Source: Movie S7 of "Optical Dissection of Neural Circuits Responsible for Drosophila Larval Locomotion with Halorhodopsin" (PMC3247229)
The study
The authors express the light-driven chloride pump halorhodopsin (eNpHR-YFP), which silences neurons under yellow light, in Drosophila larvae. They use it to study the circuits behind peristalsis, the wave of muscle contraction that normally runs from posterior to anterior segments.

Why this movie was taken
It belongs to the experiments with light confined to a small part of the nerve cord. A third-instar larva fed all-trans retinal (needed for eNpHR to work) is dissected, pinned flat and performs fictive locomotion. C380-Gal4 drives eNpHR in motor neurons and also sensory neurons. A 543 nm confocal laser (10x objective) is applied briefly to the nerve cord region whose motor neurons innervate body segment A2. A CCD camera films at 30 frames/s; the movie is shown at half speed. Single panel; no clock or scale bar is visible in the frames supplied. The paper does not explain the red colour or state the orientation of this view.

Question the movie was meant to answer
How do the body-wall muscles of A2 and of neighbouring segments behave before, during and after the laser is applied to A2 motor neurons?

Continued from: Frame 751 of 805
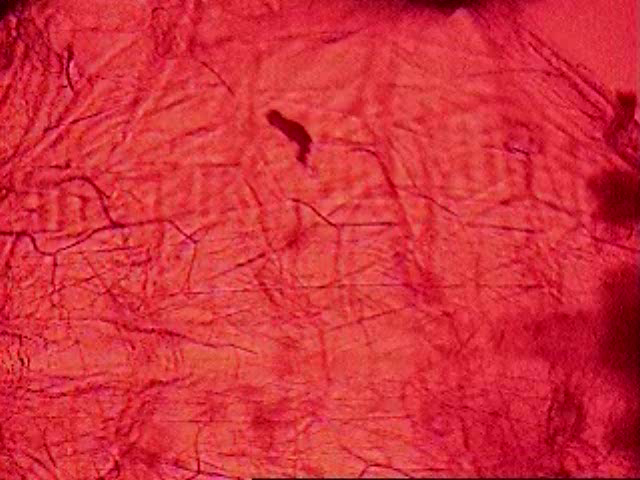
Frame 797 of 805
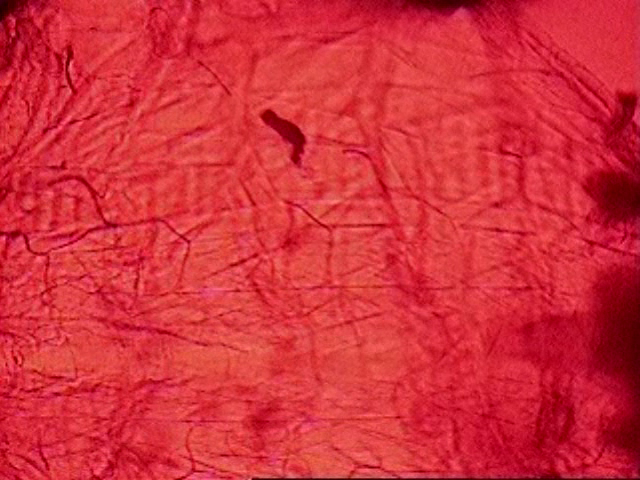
The whole visible wall now yields to a pull from the rear, most simply a new posterior contraction at or beyond the edge of view. Rear junctions, dark body and mid-wall tracheae all creep rearward by nearly equal amounts with their spacing kept, so the muscle between them is mostly carried and neither shortens nor lengthens much. Near the cord, the gradient of the last notes has nearly vanished: fibres there have probably finished relengthening, and now pass the tension on to the tissue in front.

The probable nerve cord tongue itself is drawn slightly rearward, and fine strands at its tip sharpen. These may be segmental nerves pulled taut, though they could be tracheae.

No laser spot appears, and no contraction has travelled forward as the movie nears its end. The body wall clearly shortens near the cord after the lit periods, consistent with reversible eNpHR silencing, but without an identified A2 the frames alone cannot show that A2 was blocked and recovered.

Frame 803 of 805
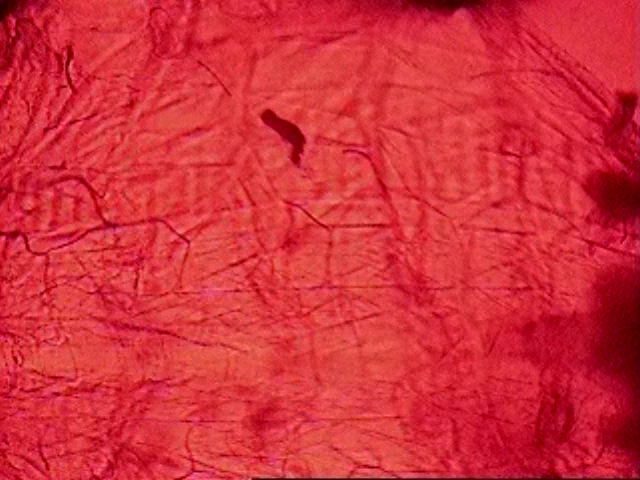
The body wall holds its length over these last frames. The rear tracheal junctions, dark body, mid-wall tracheae and probable nerve cord all keep their positions, and no new folds form. Because the film is shown at half speed, the interval is only about a tenth of a second, so a slow build-up of muscle tension could easily go unseen. The stillness neither rules out a new posterior contraction nor adds support for one.

No laser spot is visible, so eNpHR silencing is not expected to explain the pause. Balanced passive tension, or steady low motor drive, would be enough. The movie therefore ends without a second forward wave reaching the cord. What it does show is a wave that stops at the mid-wall while the cord is being scanned, followed by shortening and relaxation of the muscle ahead of it after the light has ended. This fits reversible silencing, though A2 is never marked.

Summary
Central circuits fire glutamatergic motor neurons segment by segment, so body-wall muscles shorten in turn and pull on their relaxed neighbours. The tracheae show this as they ride passively on the muscle. Times are real times from the first image (frame 151, after a title card), allowing for half-speed display at 60 movie frames per second of life. From about 1.4 to 4.2 s (frames 233–405), shortening spread from the rear to the mid-wall, while muscle behind it lengthened. The 543 nm laser then scanned the probable nerve cord four times between 4.2 and 6.4 s (frames 405–537), three full scans of about 0.5 s and a last one cut short, with gaps of about 0.2 s. The mid-wall shortened to about 60% of its starting length and stopped there. It let go, shortened once more (frames 443–461), then relaxed, and nothing ahead of it contracted. In the dark, muscle just ahead of the mid-wall began to shorten strongly at about 6.9 s (frame 567). The contraction reached the edge of the cord by 7.8 s (frame 619), and the muscle beside the cord let go abruptly at about 9 s (frames 681–699). By the end (10.9 s) the wall was nearly back to its starting layout. This fits eNpHR reversibly stopping a forward wave at the A2 border.

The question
The movie answers this well for the wall as a whole, and by inference for A2. Before light, posterior segments contracted in order toward the head. During light, the segment behind the border contracted, partly released, contracted again and relaxed, while the muscle nearer the cord did not shorten: it stayed within about 15% of its starting length. After light, that muscle shortened to little more than 60% and relaxed. The rear segments did not contract again first; they were stretched. So this was not a complete new wave from the posterior, and the best reading is that the halted wave resumed from where it stopped. In a companion recording of the same preparation at rest (Movie S8), the same scans and their ends produced only a slow drift of a few pixels, so neither light nor light-off simply triggers a contraction. Remaining limits are that no frame marks A2, no complete unlit wave is shown, and a locally started contraction cannot be excluded.

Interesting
First, the delay of the wave nearly matches the time over which the cord was scanned. It crosses the wall at about the same speed before and after the arrest, so its late arrival ahead of the mid-wall amounts to a hold of roughly 2.3 s, against 2.2 s of scanning. The circuit may keep its place in the wave until A2 motor neurons can fire, which would mean that motor neuron activity itself helps pass the wave on. Confidence is moderate, from one trial. Varying the light duration and recording the nerves of A1–A4 would test it.

Second, the mid-wall releases partway through the first scan, contracts again around the dark gap and releases partway through the second. Each scan creeps rearward along the cord, so its later lines may touch the motor neurons of the segment behind A2; alternatively the blocked circuit may simply retry. Confidence is low, as only two cycles are seen. Reversing the scan direction or using a fixed spot would separate these.

Third, the tracheae and dark body finish almost where they began, and probable denticle belts are clearest while the rear is stretched (frames 567–681) and faint at the start and end. Elastic cuticle and passive muscle may reset segment length, while tension flattens the wall into focus. I am confident of the return but not of its cause. Cutting the nerves, stretching the wall and measuring recoil would test it, and counting belts from the head could identify A2.

